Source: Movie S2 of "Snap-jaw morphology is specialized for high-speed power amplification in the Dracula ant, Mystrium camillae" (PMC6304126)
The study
The authors film mandible strikes of live ants from a colony collected in Sabah, Malaysia, to measure how the jaws move, and compare mandible shape and mechanics between worker castes and with a related biting ant.

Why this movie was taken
It is the representative recording of a complete strike by a major worker. The ant was restrained by an insect pin waxed to the top of the head; strikes were elicited with a gentle puff of air or by touching the side of a mandible with a pin. It was filmed through a stereomicroscope at 480,000 frames per second (about 2.1 µs between recorded frames; shutter speed given as 940,000 per second). The authors tracked the tip of each mandible in such recordings. Single greyscale view, with no stain or fluorescent marker; the ant appears dark on a grey background. No clock or scale bar is printed; major worker mandibles average about 1.56 mm long. Whether every movie frame is a distinct camera frame is not stated.

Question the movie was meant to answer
How does each of the two mandibles move during a strike, and with what timing relative to the other?

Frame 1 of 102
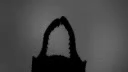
A major worker of *Mystrium camillae* appears to be holding its jaws loaded, with the two long mandibles arching forward from the front of the head and pressing together at their tips. The silhouette shows their toothed inner margins, and the front edge of the head closes the gap between their bases. Each mandible is a cuticular lever hinged to the head and pulled inward by a large closer muscle hidden inside it.

In snap-jaw ants, the muscles are known to push the tips against each other so that the mandible shafts bend and store elastic energy, much as fingers do before a snap. The tip contact serves as the latch. When one tip slips past the other, the stored strain drives a sweep far faster than direct muscle contraction could, useful for stunning prey or striking enemies in tunnels.

Here the latch is still engaged: the tips touch, one reaching slightly further forward, and the mandible with the shorter reach bows more strongly. That asymmetry might reflect unequal bending, but natural shape or viewing angle could also produce it, and a single frame cannot measure strain. The recording will test whether both mandibles move on release, and whether they do so together.

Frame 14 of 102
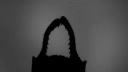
The mandibles stay latched: the tips keep the same contact, the shafts keep the same curvature, and neither base turns at its hinge. If every movie frame is a distinct camera frame, this stretch lasts only about 27 µs. Insect muscle generally takes milliseconds to build force or shorten, so the closer muscles could hardly change their pull in this time. The stillness is therefore what a jaw already loaded and waiting would show, with muscle force probably balanced by the push of tip on tip and by the stiffness of the bent cuticle. It cannot show how much strain is stored, and a jaw merely resting with its tips touching would look the same over so short a time.

No slow slide of one tip across the other is visible, so if slipping has begun it is too small to resolve here.

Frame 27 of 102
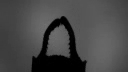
The latch still holds: the tips stay in the same contact, both shafts keep their bend, and neither base turns at its hinge. The jaws have now been still for about 55 µs since the recording began, if every movie frame is a distinct camera frame. Neither mandible has taken a lead, so the question of their relative timing remains open.

The longer hold adds one modest constraint: any creep of one tip over the other is below what the silhouette can resolve. That fits a contact held by friction or by the shape of the tips, which would probably give way suddenly, but slower sliding over milliseconds would also look motionless here. The touch or air puff must act through the ant's nerves and muscles, generally over milliseconds, so this stretch is probably too short to show the trigger building.

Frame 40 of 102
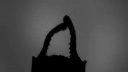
The latch is giving way: the tip of the shorter-reaching mandible is slipping back along the inner side of its partner and sweeping across toward it. The slip is slight at first, then covers most of its distance in roughly the last 8 µs, if every movie frame is a distinct camera frame. That is too fast for muscle shortening, so recoil of strained cuticle is probably driving it.

The outer part of the moving mandible turns more than its base, and its bend sharpens. This suggests the latch had been holding the tip back and partly straightening the shaft; the earlier bow is therefore poor evidence that this mandible was bent more by loading.

The partner is not making a matching inward strike. Its outer half shifts outward and straightens, probably pushed by the sliding tip. The mandibles thus begin with different motions, though their overlapping silhouettes cannot show whether the tips have fully disengaged.

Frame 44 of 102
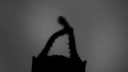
The second mandible has now been set free. The shorter-reaching mandible keeps sweeping and its shaft now turns inward from near the hinge, until its tip emerges on the outer side of its partner. The jaws must cross at different heights, though a silhouette cannot show which lies on top.

The partner stays displaced outward until the crossing is nearly complete. Its outer half then whips inward over the last two frame steps, about 4 µs if every movie frame is a distinct camera frame, with the second step larger and the tip blurred by its speed. Scaled to an average mandible, that tip is moving at tens of metres per second. Its base barely turns, so the strained shaft is probably recoiling, released once the other tip no longer props it outward.

Both mandibles therefore strike, but in sequence: the partner's inward motion starts roughly 23–25 µs after the other tip's slip first becomes visible (around frame 31). That is far too short for separate nerve commands to be the likely cause.

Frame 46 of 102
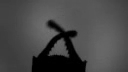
Both mandibles are now in free sweep, crossing past each other toward opposite sides. The partner, released second, is the faster: its tip covers about twice the distance of the first mandible's tip in each of two steps of similar size. Scaled to an average mandible, that is very roughly 90 m/s for the partner, if every movie frame is a distinct camera frame, and neither tip clearly slows.

The partner's motion has also spread toward its hinge. At frame 44 mainly its outer half was whipping; now the toothed shaft leans inward by about as much as the outer part, so the bend below the tip persists. Cuticle that the latch had held straighter than its natural curve probably started the whip, and rotation about the hinge now adds to it, perhaps driven by remaining strain in the shaft, head or closer-muscle apodeme.

The first mandible turns more gently, its tip pushing farther beyond the partner's outer side. Whether it has already spent more of its energy, or lost some to friction during the slip, cannot be told here.

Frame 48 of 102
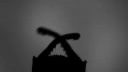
Both mandibles are still in their free strike, with the second-released partner carrying most of the motion. Its tip keeps roughly the same speed through both frame steps, still near 90 m/s when scaled to an average mandible and if every movie frame is a distinct camera frame. The first mandible's tip covers only about a third of that distance, so the two strikes remain unequal.

The partner's toothed shaft turns inward from the hinge, narrowing the gap between the jaws, while its outer part turns further still and the bend below the tip sharpens. That fits a shaft the latch had held straighter, now springing back toward its natural curve and perhaps overshooting.

The first mandible's arch flattens toward the head while its outer end turns little. That could be residual elastic recovery or inertial lag in the tip; contact at the crossing cannot be excluded in silhouette.

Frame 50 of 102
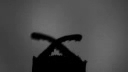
The partner's tip is past its fastest phase and is slowing: scaled to an average mandible, it falls from near 90 m/s to roughly 60 and then 45 m/s over these two steps, if every movie frame is a distinct camera frame. Its less smeared outline agrees.

The strike is not over, because the partner's toothed shaft still turns strongly about its hinge and closes most of the remaining gap in front of the head. Its outer part turns much less, so the sharp bend below the tip opens slightly. This supports the suggested overshoot: the outer mandible probably flexed past its natural curve and is now rebounding while the heavier base keeps rotating. Tip slowing alone therefore need not mean braking by muscle or a hinge stop; energy may be moving between bending and rotation, with some lost to damping and air drag.

The first mandible creeps on at roughly 15–20 m/s, probably with little stored energy left to drive it.

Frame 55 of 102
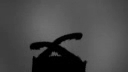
The partner's strike is ending. Its tip holds at roughly 45 m/s for two frame steps, drops below 40, then to about 10, and by the last step has almost stopped. This puts its inward sweep at roughly 25 µs, if every movie frame is a distinct camera frame.

Its shaft rotates farther about the hinge, narrowing the gap in front of the head, while its outer part turns more and the bend sharpens again. The second flexing suggests inertia carried the outer mandible on as its base slowed. A visible gap remains between that outer part and the head, so it did not stop by striking the head margin. A hinge limit or stretched cuticle and closer apodeme probably braked it, as muscle can hardly respond this fast; contact with the other mandible remains possible.

The first mandible's tip reverses, drifting slowly forward while its base does not visibly reopen. Its shaft straightens slightly, probably in elastic rebound, though contact or out-of-plane rotation could look similar.

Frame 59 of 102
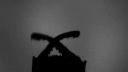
The partner has stopped closing and is springing back. Its tip reverses and swings forward, away from the head, speeding up at every step from roughly 15 to 50 m/s, scaled to an average mandible and if every movie frame is a distinct camera frame. The smearing of its outer part agrees.

Such acceleration within about 8 µs is too fast for the opener muscle, so energy stored during braking is probably being returned. The sharp bend in the partner's shaft opens, which points to strained mandible cuticle as one spring. Its base also turns back and the toothed gap widens, so the hinge region or closer apodeme may be another. This favours an elastic brake over a stop that absorbed all the energy.

The first mandible now reopens at its base too, its tip drifting more slowly back toward the midline. Its own recoil could explain this, but so could a push from the partner at the crossing, which the silhouette hides.

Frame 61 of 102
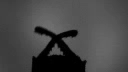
The partner's recoil is still being fed by its outer part as well as its hinge, but it has stopped accelerating. Its tip continues forward and toward the midline at roughly 50 m/s, scaled to an average mandible and if every movie frame is a distinct camera frame. The earlier step-by-step acceleration has levelled off, so the spring force is probably nearly spent or balanced by resistance.

The partner's toothed shaft turns outward about its hinge by roughly 6°, while its outer part turns about twice as far and the bend goes on opening. Bent cuticle is therefore probably still returning energy alongside base rotation. That turning base keeps alive the case for a spring at the hinge or in the closer apodeme, although the unbending outer part could also be pulling the base along. A tip returning at over half its peak inward speed suggests substantial energy was stored, but bending and rotation are too mixed to give an efficiency.

The first mandible reopens more gently, its tip moving at about 15 m/s with little change in curvature. Both jaws thus widen the toothed gap but remain crossed. Contact between them could still contribute.

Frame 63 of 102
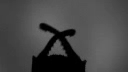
The partner is now recoiling mainly by turning at its hinge, while its outer part trails. Its toothed shaft swings outward and clearly widens the gap in front of the head, whereas the outer part turns less, so the bend stops opening and sharpens slightly. This weakens the earlier idea that an unbending tip was pulling the base along, and favours a spring nearer the hinge, such as the closer apodeme or surrounding cuticle. The outer mandible probably lags through inertia, part of a damped flexing vibration.

The partner's tip slows from nearly 50 to about 40 m/s, scaled to an average mandible and if every movie frame is a distinct camera frame, so its recoil is probably past its fastest phase.

The first mandible's tip still returns toward the midline at roughly 15 m/s, but its base barely reopens and its arch looks slightly more bowed. Elastic flexing could do this, as could out-of-plane turning or drag from the partner at the crossing.

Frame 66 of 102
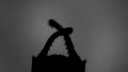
The strike is still reversing, and the partner's outer mandible is now catching up with its base. Its toothed shaft swings outward about the hinge by roughly 10°, and the outer part, which had been trailing, turns slightly more, mostly in the last step. The bend therefore stops sharpening and begins to open. That fits an elastic element near the hinge or along the closer apodeme turning the base first, with the flexible end following through inertia. Steady momentum after the spring is spent could look similar.

The partner's tip holds roughly 45 m/s through all three steps, scaled to an average mandible and if every movie frame is a distinct camera frame. This is a little above the dip at frame 63 but below the recoil's peak, so the late turn of the outer part is probably keeping the tip moving while the base slows.

The first mandible's tip returns at about 15 m/s with its base almost still, but its arch bows clearly outward. It is probably springing back toward the curved form seen before release, though drag from its partner could add to this. The crossing slides toward both tips; the jaws are uncrossing without having separated.

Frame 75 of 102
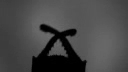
The jaws have swung back as far as they will go this time and are closing again without ever uncrossing. The partner's tip slows from about 45 m/s to nearly zero around frame 69, then accelerates inward to about 50 m/s (scaled to an average mandible, if every movie frame is a distinct camera frame). From the turning point its shaft swings inward by roughly 12° and its outer part by about 18°. Hinge rotation thus carries the whole jaw while the bend sharpens somewhat, as it did in the first strike.

A muscle could not reverse its action this quickly. The reopening swing probably stretched the closer apodeme and nearby cuticle, still under closer-muscle tension, and these now pull the jaw back. Reopening took about 29 µs, close to the roughly 25 µs first sweep, as expected of a damped oscillation about a crossed resting position.

The first mandible reverses at about the same time, its bowed arch straightening as its tip moves outward at roughly 10–20 m/s. Such shared timing could reflect pushing at the crossing, or similar springs in both jaws.

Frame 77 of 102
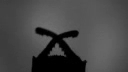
The second inward sweep continues, but it is now past its fastest phase. The partner's tip slows from about 50 m/s to roughly 40 and then 35 m/s, scaled to an average mandible and if every movie frame is a distinct camera frame. Its toothed shaft and outer part turn inward by similar small angles, so this is still mainly hinge rotation with little flexing at the bend. In a damped oscillation, the jaw would now be passing its crossed resting position and starting to strain the cuticle or hinge tissues on the far side. Friction at the crossing could slow it too.

This sweep's peak is only a little over half that of the release strike, so much of the original energy has probably been lost to damping.

The first mandible's tip also moves outward and toward the head, at roughly 15–20 m/s. Its arch keeps flattening while its base barely turns, so bending of the shaft still dominates its motion. The crossing shifts toward the head as the overlap grows, but whether the shafts push on each other remains hidden.

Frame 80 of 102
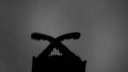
The partner mandible is still closing, carried mainly by momentum and turning at its hinge. Its tip keeps moving at roughly 30–35 m/s, scaled to an average mandible and if every movie frame is a distinct camera frame, with its path curving toward the head. The toothed shaft turns about 10° and the outer part nearly as much, so the bend changes little and the toothed gap shrinks almost entirely from the partner's side.

The braking that seemed to begin in my last note has not strengthened. A nearly steady speed suggests the jaw is still close to the balance point of its springs, with only modest drag or opposing strain. The first sweep also held its speed before stopping abruptly. This one has lasted about 23 µs since reversal, so a similar elastic brake may be near.

The first mandible's tip drifts outward and toward the head at only 10–15 m/s. Its base turns very little while its outer arch continues to change shape, leaving shaft flexing, or hidden contact with the partner, as likely contributors.

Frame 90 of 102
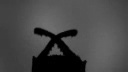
The partner mandible has hit its elastic brake again and is now recoiling a second time. Its tip falls from roughly 30 m/s to near zero around frames 83–85, then swings forward and back toward the midline, reaching about 35 m/s near frame 88 and easing toward 25–30 m/s by the end, scaled to an average mandible and if every movie frame is a distinct camera frame. A toothed gap remains at closest approach, so the jaw again turned back without its shaft closing onto the head margin.

This sweep lasted about 30 µs, close to the previous reopening. Similar durations with falling speeds support a damped spring, with a full cycle near 60 µs. This recoil is slower than the first one's 50 m/s, as expected if energy keeps being lost.

The partner's outer part turns back first and much farther, by about 11° against 4° for its shaft up to frame 88. Rotation at the hinge then catches up and widens the gap. Bent cuticle therefore probably returns its energy before a basal spring does. The first mandible reverses almost simultaneously, reaching roughly 15 m/s. Repeated shared reversals make mechanical coupling plausible, through the crossing or head capsule, but similar natural periods remain possible.

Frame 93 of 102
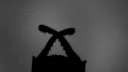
The partner mandible's second recoil is repeating the first on a smaller scale. Its tip moves forward and back toward the midline at a nearly steady 30 m/s or so, scaled to an average mandible and if every movie frame is a distinct camera frame; the first recoil held about 45–50 m/s at a similar point after reversal. The spring's push has probably faded, leaving momentum to carry the jaw against its closing tension.

Rotation at the hinge carries the motion. The toothed shaft turns outward by roughly 8° and widens the gap, while the outer part mostly shifts with little turning, so the bend sharpens, as it did in the first recoil. That recurrence supports a base turning ahead of a flexible outer mandible.

The first mandible's tip returns at about 15 m/s over a nearly still base, and its arch bows outward again. Elastic shaft flexing or drag from its partner would explain this. The crossing slides toward both tips, but the jaws remain crossed.

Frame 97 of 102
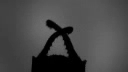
The partner mandible is still swinging open, mainly by turning at its hinge. Its tip holds near 30 m/s with at most a slight slowing, scaled to an average mandible and if every movie frame is a distinct camera frame. Its shaft turns outward by roughly 8–10°, widening the toothed gap. The outer part now turns a little farther than the shaft, mostly late in the interval, so the bend stops sharpening and opens slightly. The flexible end is probably catching up with the base after lagging through inertia.

The first mandible's tip slows from about 15 to 5–7 m/s over a nearly still base, while its arch bows farther outward. Growing resistance to bending could brake it, although contact with its partner or out-of-plane turning could contribute.

This recoil has lasted about 27 µs, close to the 29 µs first reopening, which also stayed fast until shortly before reversal. If the same damped spring is at work, the partner should turn back soon, but no reversal is visible yet. The jaws remain crossed, with less overlap near their tips.

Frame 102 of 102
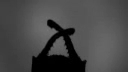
Both mandibles have reached the limit of the second reopening and begun a third, weaker closing while still crossed. The partner's tip slows from about 20 m/s to near zero around frames 99–100, then turns inward at up to 15 m/s, scaled to an average mandible and if every movie frame is a distinct camera frame. This recoil lasted about 32 µs, keeping the cycle near 60 µs and supporting the predicted damped spring.

The partner's outer part turns back first, while its toothed shaft stays open and shows no clear return. Its bent cuticle is probably recoiling before the hinge spring brings the base back.

The first mandible's tip reverses within a frame or two, perhaps slightly earlier, and reaches about 10 m/s outward and toward the head as its arch flattens. Coupling at the crossing or similar natural periods could explain this.

Overall, one slipping contact released two unequal strikes, the second starting roughly 23–25 µs after the slip began and running faster, followed by shared ringing. The recording ends before the jaws settle.

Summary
The ant's mandibles work as paired springs latched by their own tips. In snap-jaw ants, closer muscles are known to press the tips together and load the cuticle slowly, storing elastic energy in the deformed shafts (PMC7289866), so that slip releases energy faster than muscle could. Times assume every movie frame is a distinct camera frame; speeds are scaled to an average mandible.

The tips stayed latched, without clearly resolved creep, for about 63 µs. The shorter-reaching mandible then slipped inward, slowly at first, pushing its partner slightly outward until the tips cleared. The partner whipped inward from about 87 µs, its tip peaking at roughly 90 m/s or somewhat more at 92–98 µs, then stopped near 113 µs with a toothed gap still open.

Both mandibles then rang while crossed. The partner reopened until about 142 µs, closed until about 173 µs, reopened until about 205 µs and began a third, weaker closing. Generally falling speeds over a nearly constant 60 µs cycle suggest a damped spring, probably including the shaft and tissues near the hinge. The movie ends at about 210 µs, before the jaws settle; in the companion recording of loading the released jaws come to rest crossed.

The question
Both mandibles strike, in sequence and unequally. The shorter-reaching one slips first, visibly from frames 31–32 and fastest from about frame 36. Its partner moves outward, then strikes inward roughly 23–25 µs after the slip began (from frames 42–43) and is much faster (frames 45–48), its tip covering two to three times the distance per step. The fast partner reverses near frames 55, 69, 84 and 99; the first mandible reverses at the same time or up to about 6 µs earlier, with smaller swings.

The movie answers order and relative motion clearly for this strike, but absolute speed only partly. The hidden hinges leave the scale uncertain, so the same track could give a peak of about 90–115 m/s, and out-of-plane motion is unseen. Other authors quote 111 m/s as the highest value for this species (PMC7289866). One strike cannot show whether the same mandible always leads, and the silhouette hides contact at the crossing.

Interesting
1. The partner stops and rebounds repeatedly without its shaft closing onto the head margin. An elastic brake could protect the jaw when a strike misses. I am confident of the ringing, less so of where the spring lies. Compare free and target-hitting strikes, and measure hinge and apodeme stiffness by micro-CT and mechanical tests.

2. The mandible that slips first is the slower one. It may spend energy on friction while sliding, whereas its partner is freed suddenly; unequal loading or shape could also explain it. This is a moderately confident guess from one strike. Film many strikes per ant, noting which mandible leads, with two synchronized cameras to follow tip contact and mandible height.

3. The shafts flex during the strike and rebound. The partner's outer part turns ahead of its base just after each inward stop (frames 55–61 and 84–88), then lags it (frames 61–63 and 90–93), and the first mandible's arch alternately flattens and bows (frames 61 and 102). Flexibility could shape tip speed or absorb shock. I am fairly sure of the shape change, less of pure bending. A ridge on the *Mystrium* mandible is reported to act as a pivot in the snap (PMC3978267), so contact during the strike may matter too. Three-dimensional tracking with a finite-element model could separate bending from rotation and test coupling at the crossing.

